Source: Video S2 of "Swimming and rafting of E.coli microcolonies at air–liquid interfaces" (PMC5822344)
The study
The authors film E. coli MG1655 in motility buffer, in a hanging drop under a coverslip on a cavity slide, and track both single swimming bacteria and microcolonies (small groups of bacteria joined together) at the air–liquid interface.

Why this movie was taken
It is an example of a small microcolony with single swimmers nearby. The bacteria carry no reported fluorescent marker or drug treatment; the image is greyscale, from an inverted microscope with a 40X/0.6 NA objective and a fast camera. Single panel, 39 frames, with no printed clock, scale bar or labels. The paper's recordings were made at 50 frames per second, but it is not stated whether every frame is kept here, so the real interval and duration are unknown. The paper does not say what the small dark specks in the field are.

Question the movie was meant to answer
How do single swimmers and a small microcolony behave when they come near each other, and what happens to each of them?

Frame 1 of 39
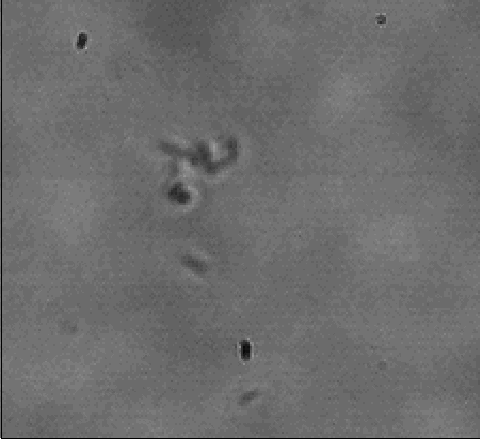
The microcolony is a small, branched group of E. coli rods held together near an air–liquid interface, and whatever flagella its cells carry would push on a shared body. In other work, a free E. coli cell swims when its proton-driven motors turn several flagella into one bundle; reversing motors loosen the bundle and the cell tumbles. At this scale viscosity removes inertia, so motion stops almost as soon as thrust does. Near a surface, the counter-rotation of body and bundle bends swimming paths into circles. In a joined group, misaligned thrusts should partly cancel and leave a net torque, so slow drift or rotation is plausible. Motility buffer normally supports swimming but not growth, so any change in group size here would more likely come from cells joining or leaving.

At the start, roughly four to six rods form a kinked chain, with a faint link to a darker, compact lump that may be a cell seen end-on or several overlapping. Two separate rods lie on the same side of the group, the nearer only a few body lengths away; they are probably the single swimmers. Their paler outlines may mean a slightly different depth. One frame cannot show who is moving, or whether the nearer rod is approaching or leaving. The sharp-edged specks cannot be assumed to be bacteria.

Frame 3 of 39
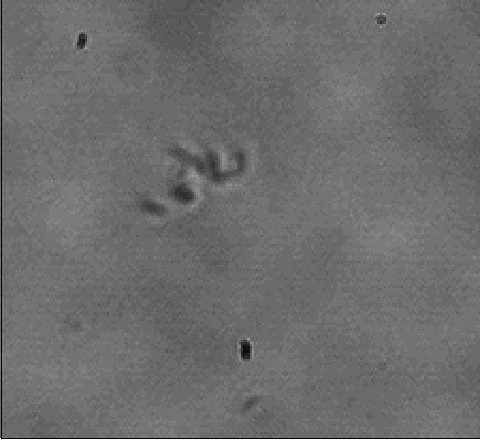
The nearer cell is actively swimming: it covers more than a body length in each frame step and comes up beside the microcolony's compact lump. Its path leads past the lump's flank, and a narrow gap remains, so attachment is not shown. The cell's long axis lies well off its direction of travel, perhaps because the flagellar bundle makes the body wobble or the colony's flow carries it sideways. Free E. coli usually swim some ten body lengths per second, so steps this long suggest that not every 50-per-second frame was kept.

The microcolony moves far less, as expected if its cells' thrusts largely cancel. Its chain shifts and turns slightly while the lump barely moves, narrowing the gap between them; the joints may flex, or the group may be tilting in depth. This began before the swimmer came alongside, so contact did not start it.

The farther rod shifts only a fraction of its length, so calling it a swimmer was premature; it may just be drifting. The sharp specks stay fixed, which suggests dirt in the optics.

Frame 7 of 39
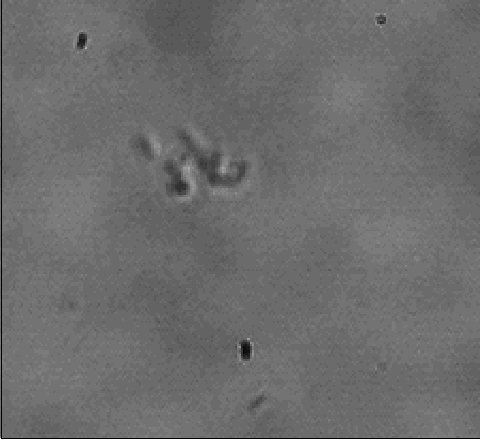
The microcolony is now turning slowly as a group. Its arm, lump and hooked end all swing clockwise, by roughly 15 to 30 degrees, while its middle hardly shifts. This fits thrusts that nearly cancel but leave a net torque. The unequal swings suggest some flexing or tilt as well. The lump lengthens into a rod with a dark end, so it was probably a tilted cell or overlapping cells.

The swimmer slows once it is alongside, from more than a body length per frame step to roughly half, and moves around the colony in the same clockwise sense. It gains about 20 degrees on the group, half of that in the first step, so it is not rigidly attached. Yet its distance from the colony's middle stays near three and a half body lengths, and its body turns with its path, remaining some 40 degrees off it. A flexible link, such as tangled flagella, would slow and turn a cell like this; flow from the turning colony, surface-induced curving or a partial change in its flagellar bundle could also contribute, and a gap remains visible.

The farther rod still only creeps. A faint, out-of-focus object beyond the swimmer also drifts steadily, so background flow may contribute.

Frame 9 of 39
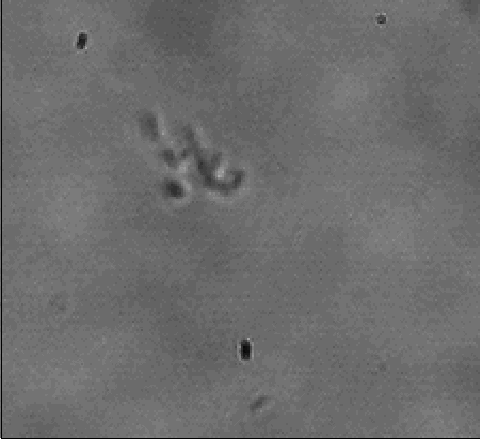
The microcolony keeps turning clockwise by roughly 10 to 15 degrees: its long arm becomes steeper while its hooked end swings around the middle. A persistent net torque from its cells, or from the nearby interface, could sustain this.

What I called the lump now resolves into at least two parts, so reading it as one lengthening rod was probably wrong. The part linked to the arm swings along with the colony, while the dark, compact cell shifts slightly outward and a clear gap opens between them. This cell may be loosening or swinging on a joint; a tilt that takes a connection out of focus could look the same, so detachment is not established.

The swimmer keeps advancing along the flank at about half a body length per frame step, its body turning nearly parallel to the arm. A gap still separates them.

The farther rod barely moves while the faint object drifts the opposite way, which argues against one uniform flow; that object may be a cell at another depth.

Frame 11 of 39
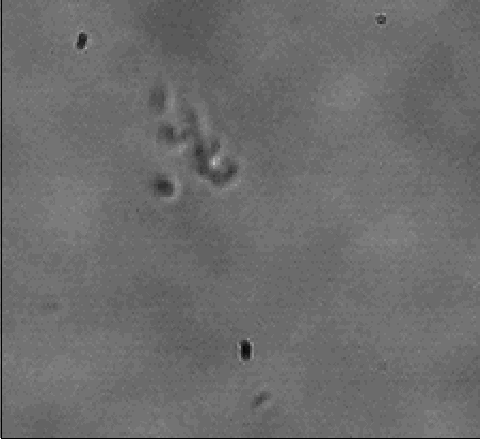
The compact cell is now parting from the side cell linked to the arm. It slips outward in the first frame step, then hardly moves while the colony travels on, increasing its distance from that side cell by about two thirds. It shares neither the colony's shift nor its turn, so a rigid joint is ruled out. A thin, unseen tether or a chance neighbour that was never attached remains possible. Its blurred, rounded outline suggests a tilted cell at a different depth.

The colony still turns clockwise at about the same rate, by some 12 degrees, but now its middle also shifts, along the swimmer's direction. The cells' thrusts probably no longer cancel as well; losing the compact cell's drag or push could contribute.

The swimmer holds about half a body length per frame step, turns upright and sweeps around the colony's middle by about as much as the colony turns. The side cell nearly keeps pace, so their separation stays almost constant. A weak link or flow coupling could explain this; parallel swimming could too, and no joint is visible.

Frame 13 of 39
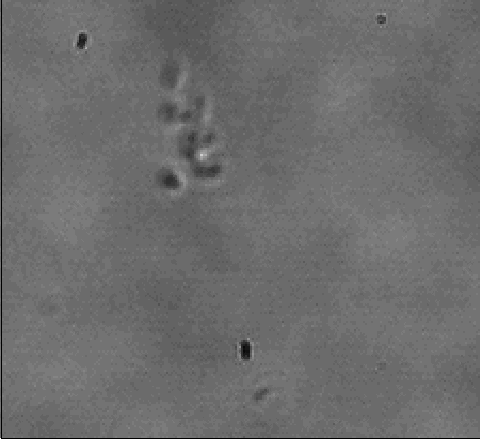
The microcolony now turns clockwise by about 25 degrees, its fastest turn so far, and the swimmer turns with it. Swimmer, side cell and hooked end keep nearly constant spacings, with the swimmer and side cell both sweeping some 17 degrees around the colony's middle, whereas on first coming alongside the swimmer outpaced the group. This strengthens the case for a mechanical link, perhaps tangled flagella or a cell out of focus; close flow coupling for two frame steps could look the same, and a gap remains. If the swimmer is attached, its off-centre thrust probably adds torque, which would suit the faster turn.

The compact cell does not share the rotation. It creeps toward the group while the hooked end swings toward it, cutting their centre-to-centre distance by about a third, even as the side cell moves farther off. The earlier parting therefore described separation from the side cell, not clear departure from the colony. Flow drawn around the turning group, weak swimming or a slack tether could explain its motion.

The farther rod still only creeps.

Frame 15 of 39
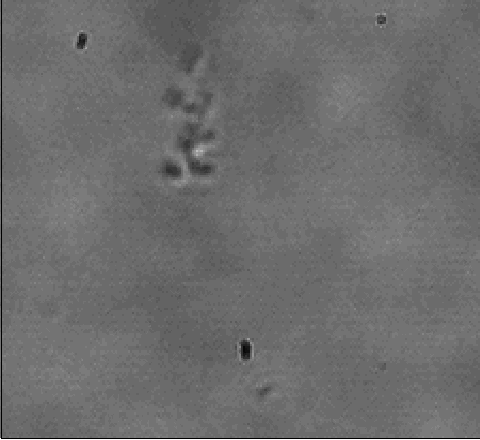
The microcolony keeps turning clockwise, by roughly 10 to 15 degrees, so its net torque persists, though more weakly than in the last interval. Its side cell sweeps ahead while the hooked end swings back the other way around a middle that shifts only slightly.

The swimmer still travels with that turn. It covers about half a body length per frame step and sweeps around the colony's middle through nearly the same angle as the side cell, its spacing from that cell almost unchanged. Its body turns slightly more than the group does, by nearly 20 degrees. A rigid joint fits this poorly; a flexible, pivoting link, or flow coupling plus its own thrust, fits better. It also fades, probably because it is tilting or changing depth.

The compact cell edges along with the colony's slight overall shift, mostly in the second frame step, as the hooked end swings toward it. The gap between them narrows but stays open. Its blurred axis barely turns while the colony does, which suits a loose tether, flow or weak swimming better than a fixed joint.

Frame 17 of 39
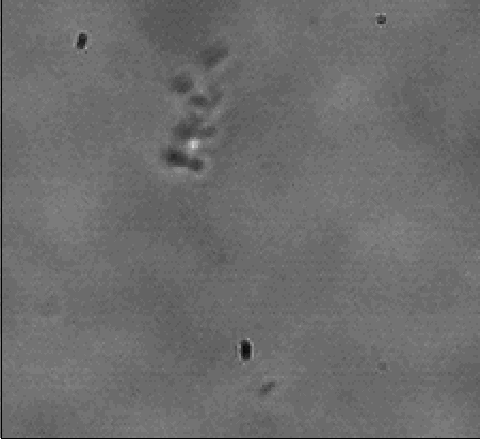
The compact cell is now in apparent contact with the microcolony. The hooked end first swings about a third of a body length toward it while it barely moves, and their dark outlines meet. Then both shift in the direction of the colony's long arm, the compact cell farther, so the pair turns clockwise with the group. Until now this cell had not shared the rotation, so a link or close pushing contact is plausible. Overlap at different depths could mimic the join, and one frame step of shared motion cannot prove adhesion. The colony's own turning seems to have closed the gap, rather than active homing.

The colony turns by about 15 degrees and also shifts along its arm, so its thrusts leave a net push as well as a torque.

The swimmer moves across the arm's end at about half a body length per frame step, sweeping around the colony's middle by about as much as the colony turns, and its distance from the side cell hardly changes. Its body, however, turns clockwise by nearly 30 degrees, well beyond the group. A rigid joint does not fit; a pivoting tether does, and surface-bent swimming with flow coupling remains possible.

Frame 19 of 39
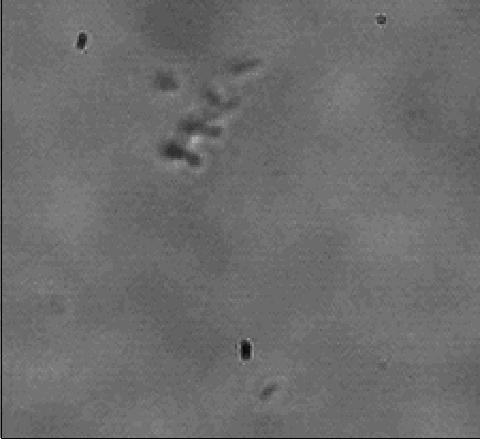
The microcolony appears to be losing its side cell. The rounded cell flanking the arm's end, which I take to be that cell, moves outward in both frame steps while the arm sweeps the other way, so a close neighbour becomes a clear gap and their separation roughly doubles. Flow from the turning group should carry it clockwise, so its opposite motion suggests its own thrust or a link giving way. It stays blurred, so a long tether cannot be excluded.

The rest of the colony turns another 10 to 15 degrees, the arm more than the opposite end, so it flexes. The compact cell and hooked end stay together and move alike, which strengthens the case for a link there.

The swimmer holds about half a body length per step around the arm's tip, at nearly constant distance from it, but its separation from the side cell nearly doubles. That weakens my suggestion of a link between those two. Its body now lies well off its path, so colony flow or a flexible tether to the arm probably helps carry it.

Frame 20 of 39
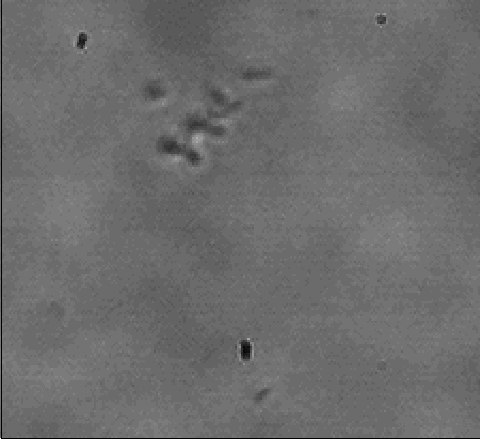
The rounded side cell probably swims under its own power, since it moves about half a swimmer's body length in one frame step, nearly as fast as the swimmer, and against the colony's clockwise turn. It draws farther from the arm but closer to the compact cell's end, while its distance from the colony's middle hardly changes. "Losing its side cell" was therefore too strong: it is separating from the arm, not clearly leaving the group's surroundings. Passive flow from the turning colony fits poorly, though a cell swimming at another depth is possible.

The colony turns by roughly 8 degrees, the compact cell and hooked end still moving together, so their apparent link persists.

The swimmer moves around the arm's tip at nearly fixed distance, its body turning about as far as it sweeps. A flexible tether would produce this; surface-curved swimming plus colony flow could too.

The farther rod advances about a third of its length along its axis, so it may be swimming weakly.

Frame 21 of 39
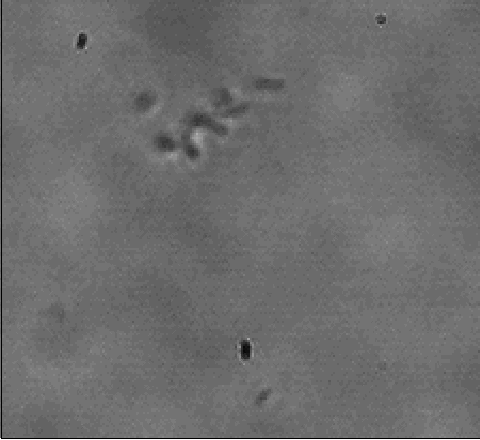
The microcolony keeps a steady net torque, turning clockwise by another 8 degrees or so. Its shape changes as well: a curved segment between the middle and hooked end becomes clearer, while one arm cell becomes rounder, probably as cells tilt or flex at their joints.

The join with the compact cell looks weaker. Their dark bridge fades to a faint connection, although their centres hardly separate. A thinner link or a change in depth could do this, so it is not yet release.

The side cell sustains its opposite course, covering about half a body length and sweeping roughly 15 to 20 degrees anticlockwise without a large change in its distance from the colony's middle. This supports self-propulsion, perhaps curved by a surface; a long tether is not excluded.

The swimmer still rounds the arm's tip clockwise at similar speed and distance. Its body turns by about 7 degrees, its path sweeps by some 10, and the colony turns nearly as much, so all three agree within error. That is what a linked cell would do, although flow coupling plus its own thrust still fits. The farther rod returns to creeping, so its earlier step was not sustained swimming.

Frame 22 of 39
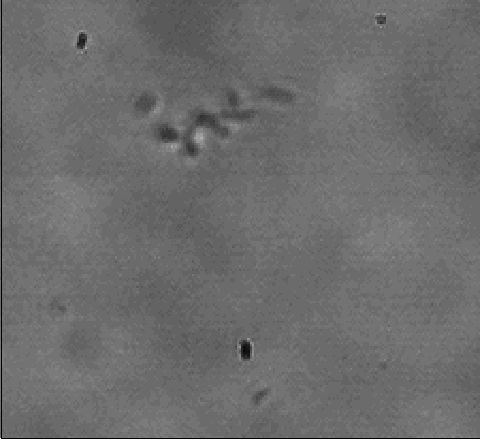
The side cell's net propulsion has nearly vanished, since it moves only a small fraction of a body length after covering about half of one in each of the last steps. With no inertia to carry it, a tumble, a motor change, a taut tether or thrust balanced against the colony's opposing flow could all stop it at once; one step cannot separate these.

The microcolony keeps its torque, turning clockwise by roughly 10 degrees. The compact cell sweeps upward around the hooked end at almost unchanged separation, so the weaker-looking join still carries it, perhaps as a pivot. That sweep, rather than the side cell, now closes the gap between the two. The rounded arm cell lengthens again, probably tilting back toward the focal plane.

The swimmer still moves nearly half a body length, but the arm's tip makes almost the same shift and the two sweep through similar angles. This strengthens the case for flow coupling or a flexible tether, though a gap remains.

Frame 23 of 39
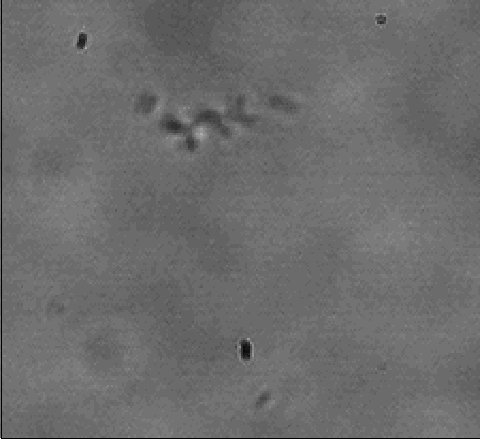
The microcolony's net torque persists: it turns clockwise again, by roughly 10 degrees across its middle and compact-cell end. The arm turns farther, perhaps 20 degrees, its upright cell swinging with it, so the joints probably flex or the arm tilts.

The compact cell again looks continuous with the colony through a dark bridge near the base of the hooked end. It keeps its distance from that end as both turn, so the recent fading was more likely tilt or a change in depth than a weakening link.

The side cell stays almost still for a second step, while the compact cell sweeps closer to it. A lasting stall fits a tumble, a taut tether or thrust balanced against colony flow; the small remaining gap gives no sign of attachment.

The swimmer slows to about a third of a body length, yet its distance from the arm's tip barely changes. It shifts partly sideways to its own axis, which suggests that flow or a flexible tether, besides its own thrust, carries it.

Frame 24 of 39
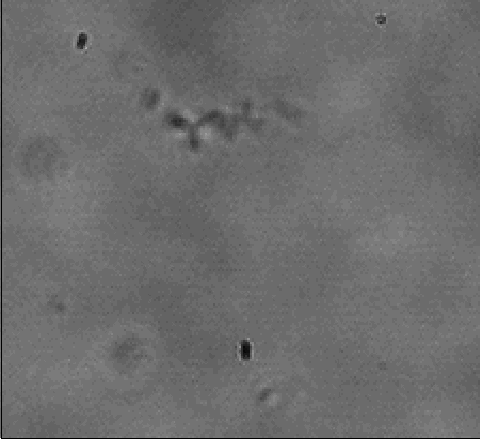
The side cell now moves with the microcolony after two nearly still steps. It shifts only about a fifth of a body length, but clockwise, in almost the same direction and distance as the compact cell, so their small gap hardly changes. With its thrust gone or redirected, flow from the turning group could carry it; a taut tether or its own swimming would also fit, and one step shows no attachment.

The colony keeps its torque, turning by roughly 6 or 7 degrees, and also drifts slightly toward its arm, so its thrusts leave a net push as well. The compact cell, hooked end and middle chain now meet in a continuous Y-shaped junction, which strengthens the case that the compact cell is linked there.

The swimmer moves nearly half a body length around the arm's tip at nearly constant distance. Since it came alongside, it has kept almost the same place beyond the arm while the colony turned through more than 150 degrees. Flow around a turning body weakens with distance and should have let it lag, so a flexible link is now the better explanation; closely matched swimming remains possible. It fades sharply while the colony stays visible, so it is probably changing depth or tilting rather than vanishing.

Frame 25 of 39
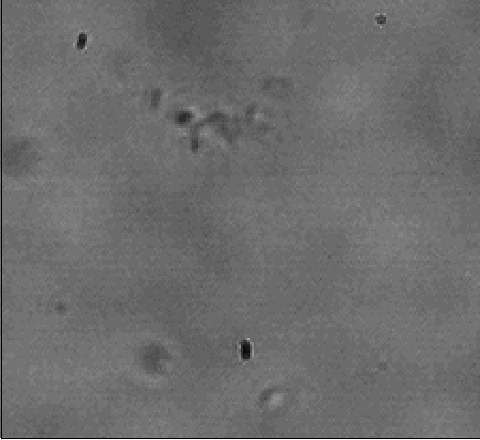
The swimmer has probably broken away from its place beside the microcolony's arm, under its own thrust. The faint cell beside the arm's tip now lies more than a body length away on an anticlockwise course, with its axis turned, while the colony still turns clockwise by about 8 degrees. This is nearly three times its last step and against the colony's flow, so flow coupling alone fits poorly. Release of a flexible link, a tumble or a motor reversal could explain it, and these may go together. Its distance from the arm's upright cell hardly changes, so a tether remains possible, and its faintness leaves its identity uncertain.

The compact cell rounds and its bridge to the Y-shaped junction disappears, yet it moves closer to that junction, so tilt is likelier than release. The side cell follows the same general drift at a similar gap, lengthening as if tilting into the focal plane.

Two out-of-focus objects away from the colony move in opposite directions, so one uniform flow cannot account for all this motion.

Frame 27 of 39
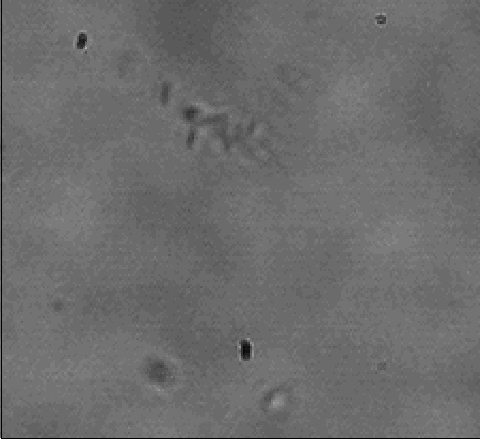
The microcolony keeps its net torque, turning clockwise by roughly 15 degrees over two frame steps, with its middle chain and arm swinging down together. The compact cell again meets the junction and shares this turn, so the vanished bridge was more likely tilt than release. The hooked end also swings clockwise beneath it, as a cell on a flexible joint would.

The side cell still travels broadly with the group, moving about half a body length in all and ending slightly closer to it. It moves mostly sideways to its own axis, which suits flow or a slack tether better than its own thrust. It sharpens, probably lying flatter near the focal plane.

The swimmer is now hard to follow. If the faint, fringed rod beyond the arm is the same cell, it jumps outward by about a body length, then shifts back clockwise while blurring. Its gap from the arm's upright cell grows by more than half, so a short tether there looks unlikely; it is probably swimming away at another depth.

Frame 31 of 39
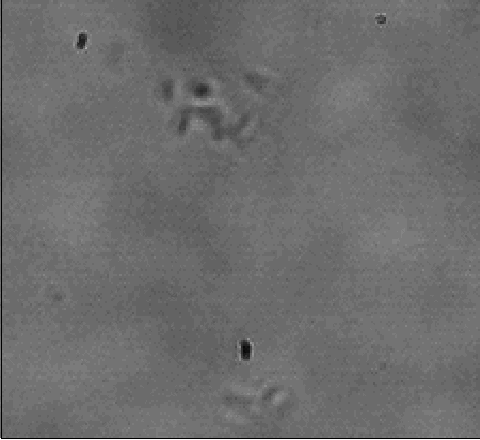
The microcolony's junction is opening around the compact cell. They shift together in the first frame step, then the compact cell moves outward and clockwise, until its distance from the hooked end is about half again as large. It rounds and blurs while a clear gap replaces the bridge. Tilting on a flexible joint or release would both fit, though the growing distance makes release likelier than at earlier fadings.

The hooked end and chain now form a continuous arch. The colony shifts about half a body length, then nearly stops, having turned clockwise by under 10 degrees, so thrust and torque now balance better; losing the swimmer's or the compact cell's push could contribute. The side cell barely moves.

The swimmer, if still the same faint cell, curves back toward the arm, turns sharply, then jumps nearly two body lengths in the opposite sense. "Swimming away" was therefore wrong; it keeps redirecting nearby, probably under its own power.

Far from the colony, a cell that has come into the focal plane from another depth advances by up to a body length per step toward the nearly still farther rod, as a free swimmer would, and blurs again as it arrives. The farther rod now looks like a bright-centred ring, so it has probably tilted or changed depth.

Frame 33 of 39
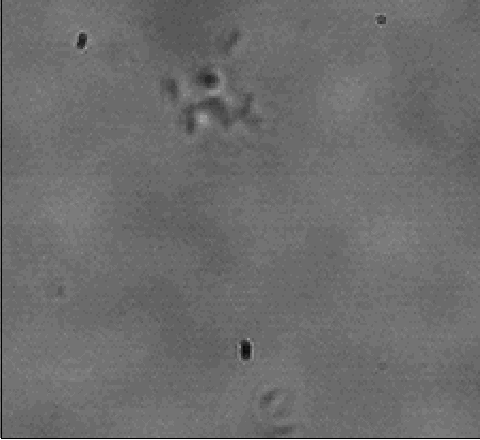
The microcolony's net torque has probably reversed: its arch and arm swing anticlockwise by about 7 to 8 degrees in each frame step, after the long clockwise spell. The arm rises, the hooked end shifts sideways, and the group drifts toward the compact cell. Motor reversals or rebundling in a few cells could tip such a nearly balanced sum; a changed tilt against the interface could too.

The compact cell shifts with the arch at an almost unchanged gap. This weakens my case for release: a flexible link or flow coupling still fits. The side cell hardly travels, but its axis tips anticlockwise too, as local flow could do.

If it is the same cell, the swimmer covers about a body length, then rather less, curving anticlockwise around the group and away from the arm. Its axis then swings sharply, as in a tumble or wobble.

The distant blurred swimmer skirts its nearly still neighbour and continues past, so that encounter produced no visible joining.

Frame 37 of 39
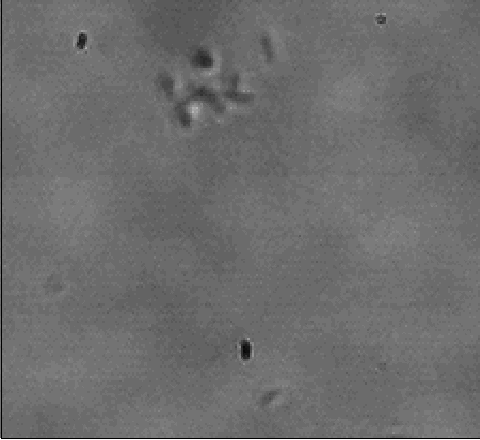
The compact cell edges away from the microcolony at the end of this interval. Its gap from the arch barely changes for three frame steps, then widens by about a third in the last, with no visible bridge. It pulls ahead as the whole group drifts the same way, which suggests its own thrust and favours release. A long, pivoting tether or a tilt in depth remains possible.

The reversed torque is sustained at first: the arm rises and the hooked end tips anticlockwise, turning the group about 10 to 15 degrees, mostly in the second step, before it nearly stops. The side cell ends up shifting slightly with the group, as flow or a slack link would allow.

The swimmer heads outward and leaves the field, so any link to the arm is now very unlikely. A cell then re-enters farther along and travels inward by about one and a half body lengths. It could be the same cell looping back, perhaps on a surface-bent path, or another.

The distant swimmer travels on alone, leaving its neighbour almost still.

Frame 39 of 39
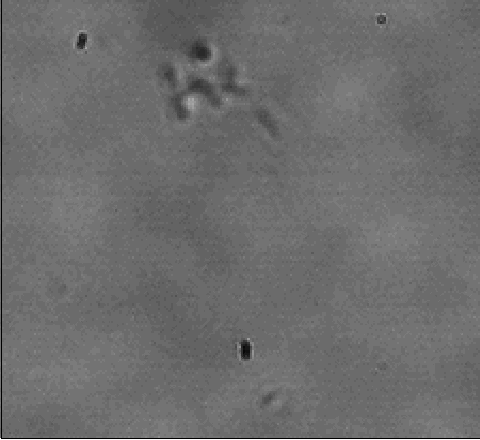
The re-entering swimmer passes the microcolony under its own thrust and does not join it. It covers nearly one and a half body lengths, coming within about half a body length of the arm's tip, then about one more as the gap reopens. Its path and axis bend anticlockwise and away, as surface-curved swimming or flow deflection could do. It neither stalls nor stays beside the arm, so this pass shows no capture.

The microcolony drifts about a third of a body length the opposite way with little overall rotation, so the reversed torque has largely faded while a small net push remains. The arm's outer cell keeps its tilt within a few degrees as the swimmer goes by, so the passing flow leaves no clear mark on the arm.

The compact cell and side cell share the drift. The compact cell's gap shows no net widening, so "away" was too strong: a loose link or flow coupling remains possible, and release is unproven.

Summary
Flagellar thrust moves the single cells, while in the microcolony the thrusts of joined cells probably largely cancel, leaving a small net push and torque. The frame interval is unknown, so times are frame numbers. By about frame 28, the colony had turned clockwise through roughly half a turn, flexing or tilting as it went. It then nearly stopped turning, reversed by frames 31 to 33, turned anticlockwise for perhaps 20 to 30 degrees, and had mostly stopped by frame 37. The group also drifted about two body lengths overall.

The swimmer came alongside by frame 3, slowed, and from about frame 4 to frame 24 kept nearly the same place beyond the colony's arm as the colony turned. It broke away by frame 25, redirected repeatedly and left the field by frame 35. A cell, perhaps the same one, re-entered at frame 36 and passed by frame 39. The compact cell approached, seemed to join, and separated again, while the side cell left the arm at frames 17 to 19 and ended beside the hooked end.

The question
The movie answers partly. The swimmer slowed on arrival and then turned with the colony for about twenty frames, through more than 150 degrees, staying about three and a half body lengths from its middle. This looks like temporary capture by a flexible link, although a gap was always visible and closely matched swimming is not excluded. It then left and swam freely (frames 25 to 35). The later pass bent away without stalling or joining (frames 37 to 39). The colony kept its connected core. It was already turning slowly before the first close approach, by a few degrees per frame step, against about eight while the swimmer was alongside. It kept turning for about three steps after the swimmer left, then stalled and reversed. The swimmer may have added torque, but one event cannot show it. The compact cell's apparent contact (from frame 17) and later separation (by frame 31) could reflect joining and release, or tilt and depth. One colony, unseen flagella, uncertain identities and unknown timing limit the answer.

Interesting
First, the swimmer held its place beside the turning arm for about twenty frames, then broke away in one. Flow around a turning body weakens with distance and should have let it lag, so tangled flagella or another flexible link is likelier. Confidence is moderate. In other work, *E. coli* aggregation needs motile flagella as well as the adhesin antigen 43 (PMC5056481). Labelled flagella and adhesin mutants would test what holds such a cell.

Second, the colony's rotation reversed by frames 31 to 33. A few motors may have switched or bundles reformed, tipping a nearly balanced torque, or the loss of the swimmer may have changed that balance. In swimming choanoflagellate colonies, the residual force and torque are only of the order of one cell's (PMC7616083). I am fairly sure of the reversal but unsure of its cause. Comparing smooth-swimming *cheY* mutants, with labelled flagella, would test this.

Third, the compact and side cells stayed near the group without a constant visible joint. As the colony turned, the compact cell fell behind, ending up beside the hooked end, and the side cell later did the same. When the turning stalled and reversed, the compact cell moved back much of the way. This could mean flexible tethers, flow trapping or weak swimming. Confidence is moderate for the association and low for a tether. Flagellar staining, three-dimensional tracking and non-flagellated colonies would separate these.

